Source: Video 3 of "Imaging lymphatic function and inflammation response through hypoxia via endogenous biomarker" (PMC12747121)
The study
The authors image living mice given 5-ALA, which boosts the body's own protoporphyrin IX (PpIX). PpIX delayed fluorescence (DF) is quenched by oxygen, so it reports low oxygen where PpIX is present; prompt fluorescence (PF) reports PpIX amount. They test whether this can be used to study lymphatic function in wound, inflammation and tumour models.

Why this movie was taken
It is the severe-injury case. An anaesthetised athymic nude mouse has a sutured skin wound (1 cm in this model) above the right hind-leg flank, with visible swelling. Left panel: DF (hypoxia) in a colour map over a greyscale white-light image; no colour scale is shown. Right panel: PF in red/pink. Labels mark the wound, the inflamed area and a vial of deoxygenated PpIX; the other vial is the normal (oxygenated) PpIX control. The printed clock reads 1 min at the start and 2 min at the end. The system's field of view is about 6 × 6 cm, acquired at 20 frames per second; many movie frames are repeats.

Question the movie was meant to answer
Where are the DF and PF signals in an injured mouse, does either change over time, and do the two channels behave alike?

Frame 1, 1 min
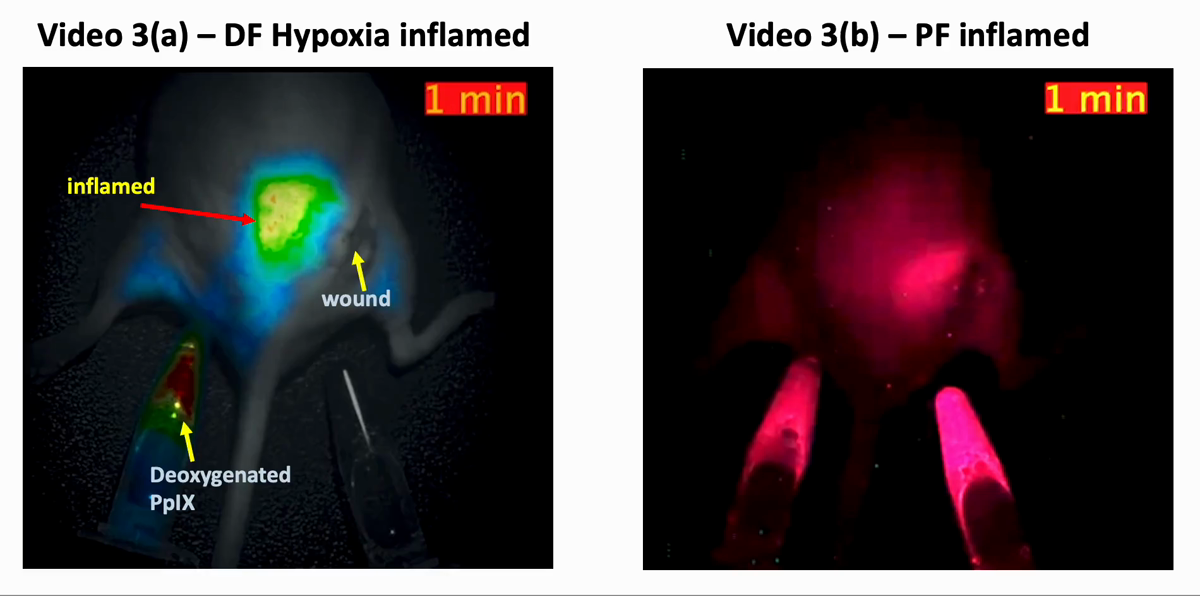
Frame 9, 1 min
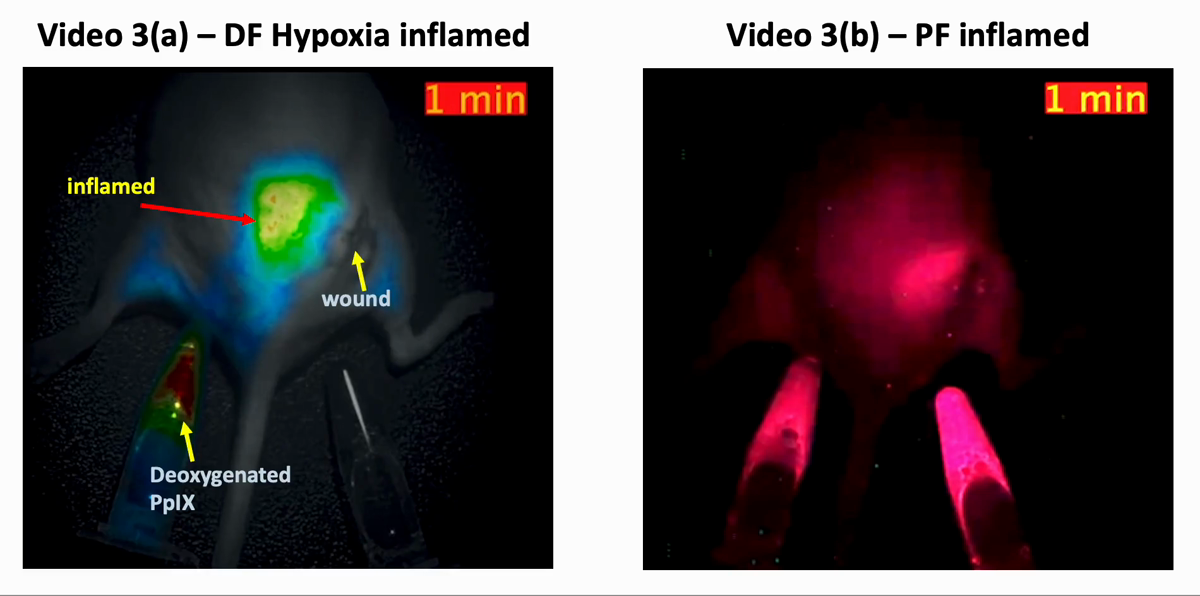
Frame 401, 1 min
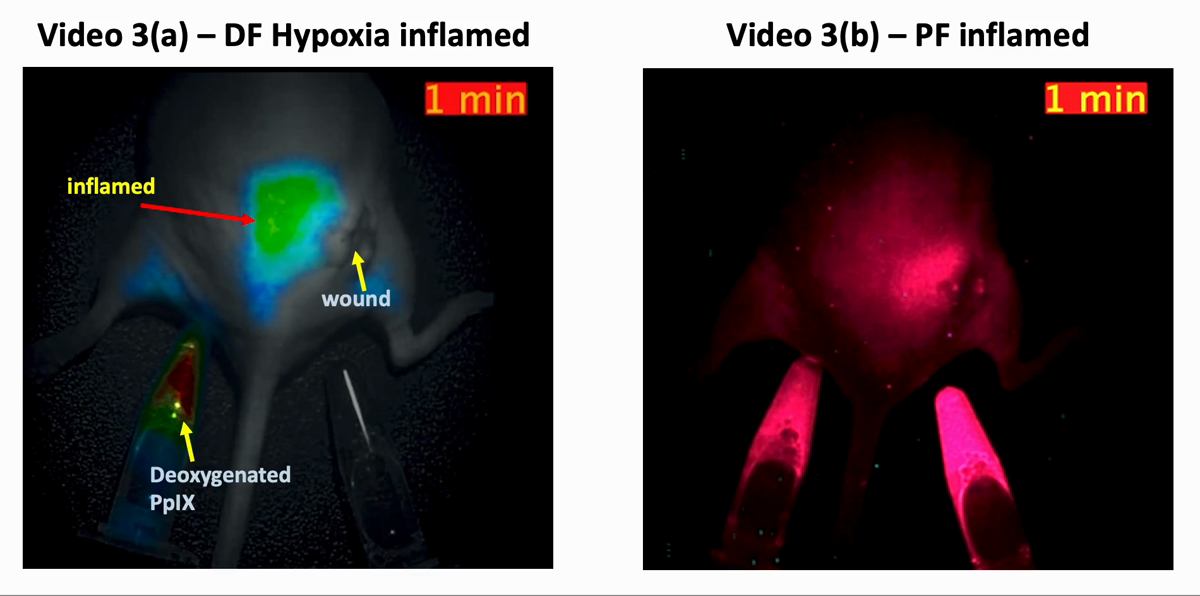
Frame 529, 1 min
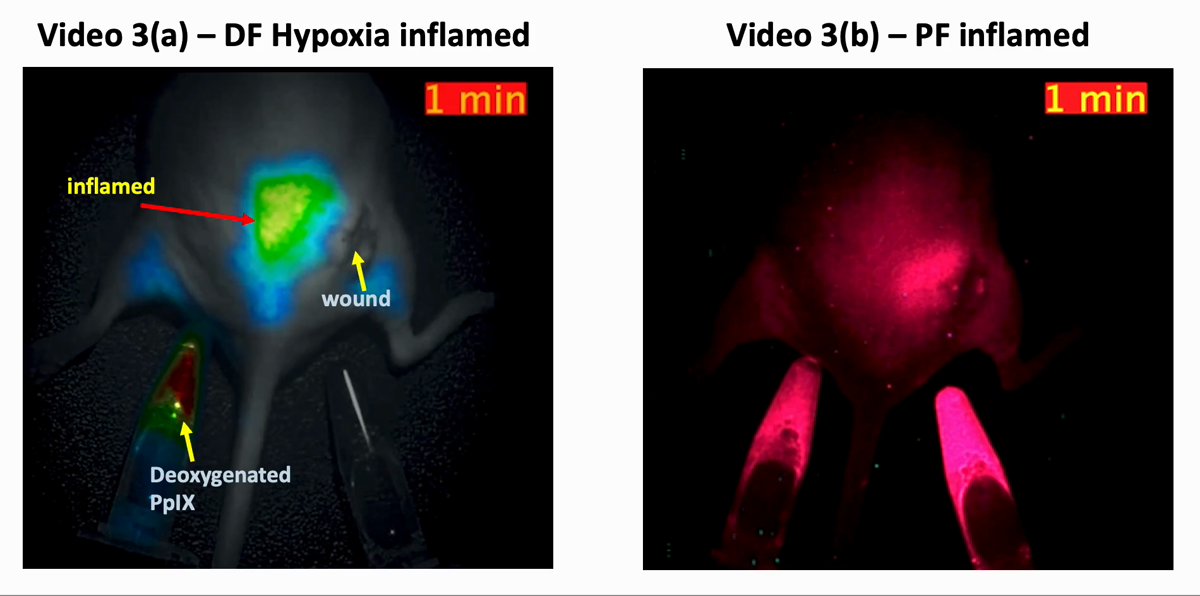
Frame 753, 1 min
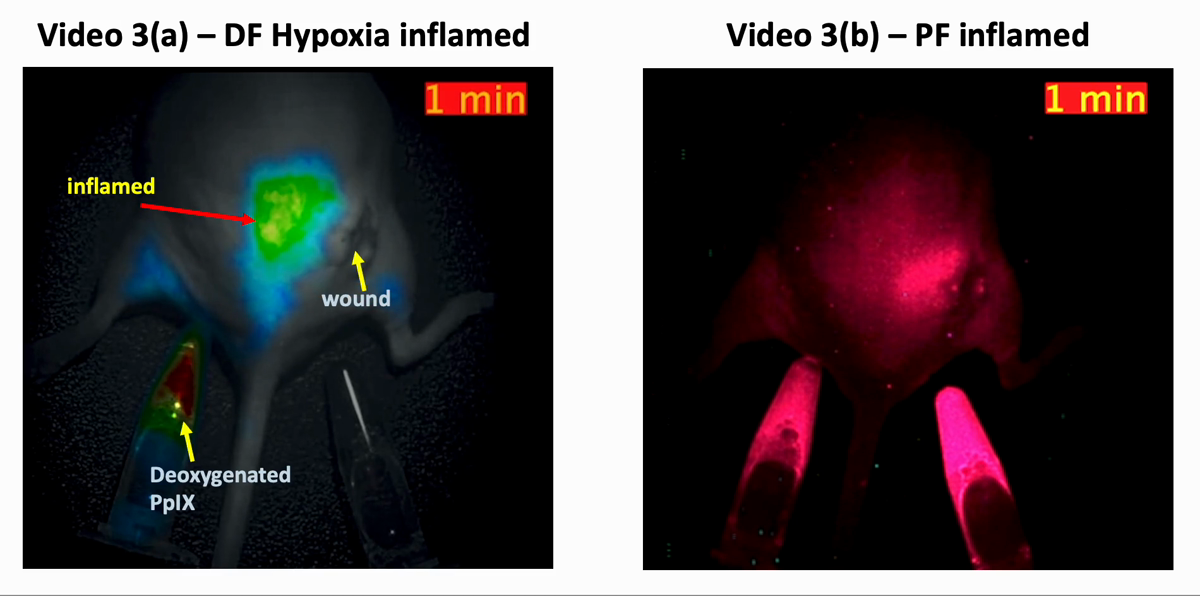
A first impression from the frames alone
Regular oscillation of the hypoxia signal in the inflamed core, without a matching PF change. The core's high-DF zone shrinks to a remnant and rebuilds six times at nearly even spacing. Lows fall near frames 350, 900, 1450, 2000, 2560 and 3080. PF keeps its pattern and the deoxygenated vial does not follow the swings, so a change in PpIX amount or in excitation is a poor explanation. PpIX DF is quenched by oxygen, so the likely variable is local oxygen. The background describes a hypoxic inflamed area but no rhythm. Vasomotion in compressed vessels, lymphatic pumping and a breathing-linked effect all remain possible.

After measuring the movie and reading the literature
Low-oxygen signal pulses in injured skin: already published
In one mouse the low-oxygen signal beside a swollen wound rises and falls six times in this clip while the dye-amount signal stays nearly flat at that rhythm, but the paper itself already plots this pulsing.

The cause of this rhythm cannot be tested from the movie: there is no breathing record, no flow measurement and no raw data for this mouse. What can be tested is whether the rhythm exists, and it does.

Beside the sutured wound lies a patch of skin with strong delayed fluorescence, read as low oxygen. The first reader saw its brightest zone shrink and rebuild six times. All six lows are there. The DF panel contains only about 45 distinct images, each held for about 75 movie frames. The lows come 8, 7, 7, 8 and 7 images apart, within 30 frames of those listed, and the peak is sharper than autocorrelated noise gives. Yellow and green parts of the core move together, although the colour step enlarges the swing. The clip does not loop. This is one region in one mouse; none of the five other movies supplies an independent repeat.

At the same period, prompt fluorescence in the core varies by 0.5% and the deoxygenated vial by 0.1%, so dye amount and lamp output are poor explanations. PF does fluctuate by 1-2% at another period, shared with a vial, and the two panels are not frame-matched. The rhythm is not exclusive to the core: tail base and left groin follow it in part, the right groin does not.

The rhythm is not new. Section 2.6 and Fig. 7(d) box this same core and plot seven pulsations in 60 s, about 0.1 Hz, and the supplement says that the kinetics are absent in PF. The reader's statement that no rhythm was described holds only for the short background supplied.

The authors infer lymphatic drainage and reject vasomotion because skin elsewhere is still. That is weak, since DF is visible only where oxygen is already low. Skin blood flow in isoflurane-anaesthetised mice has a myogenic rhythm at 0.092-0.104 Hz, close to the value here, so rhythmic small-vessel flow changing local oxygen is my preferred reading, at slightly under even odds. It is inference.

Aliased breathing deserves more weight than the paper gives it. If the 60 s axis is right, distinct images are about 1.2 s apart, and breathing near 42-45 or 55-59 per minute would look like about seven per minute. The paper's animals breathe near 50. A still vial cannot exclude this, because it does not breathe. A dense trace from another mouse shows a slow rhythm, which counts against aliasing but is not this recording.

Verdict: confirmed, already published, mechanism unsettled.

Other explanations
1. Breathing aliased by sparse sampling, or another body-wide cause (about 0.25). For: distinct DF images are about 1.2 s apart if the paper's 60 s axis is right, so breathing near 42-45 or 55-59 per min would alias to about 7 per min; the paper's box plot puts breathing near 50 per min; tail base and left groin partly share the rhythm. A still vial does not exclude it, although the paper says so. Against: the dense Fig. 2a trace of another mouse is slow without aliasing; right groin does not share the rhythm (r=0.06). Not tested: breathing record and edge tracking in the PF panel; a low edge signal in the variation map is only suggestive. The Methods state 20 fps; whether the 45 images are averages or picks is not stated.
2. Lymphatic pumping, the authors' reading (about 0.2). For: they quote mouse lymphatic rates of 2-15/min. Against: the core is a broad patch, not a traced vessel or node; ICG showed no pulsations.
3. Excitation, camera or PpIX amount (about 0.05). Against: PF and vial amplitudes of 0.1-0.5% at this period. For: weak vial correlation.
4. Colour map or loop as the whole cause (about 0.05). Against: green and yellow parts agree; no duplicates. Colour steps do inflate the swing.

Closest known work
PMC12747121 (opened): same recording, same rhythm, plotted in Fig. 7(d). Nothing about the core rhythm or the flat PF is left as new; only the preferred cause differs.
PMC6336806 (opened): nearest outside paper. Isoflurane-anaesthetised mouse skin, blood-flow oscillation at 0.092-0.104 Hz; healthy skin, laser Doppler and NAD(P)H, no oxygen map.
PMC9549807 (opened by keyword passages): real-time PpIX DF/PF hypoxia imaging in mice, mentions cycling tumour hypoxia; no spontaneous 0.1 Hz rhythm in the passages read.
PMC12074523 (abstract only): human skin myogenic oscillations 0.052-0.15 Hz, stronger under hypoxia.
PMC12715225 (abstract only): about 0.1 Hz cerebral vasomotion in rats, tissue oxygen in a subset.

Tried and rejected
Looped clip in the main movie (no duplicate images). Vial or PF carrying the core period at meaningful amplitude. Spikes every 42 frames in all regions including white light: judged to be codec keyframes, removed by taking the median of each held image. Video 4_2 as an independent repeat: folding on its loop was poor, so no cycle count is claimed. Absolute rate from the printed clock: with about 22 images under each label, spacing is at most about 2.7 s per image, so the apparent rhythm is not slower than about 0.05 Hz and cannot be fixed more exactly. My earlier wording that all other regions keep different timing was too strong and is narrowed here.

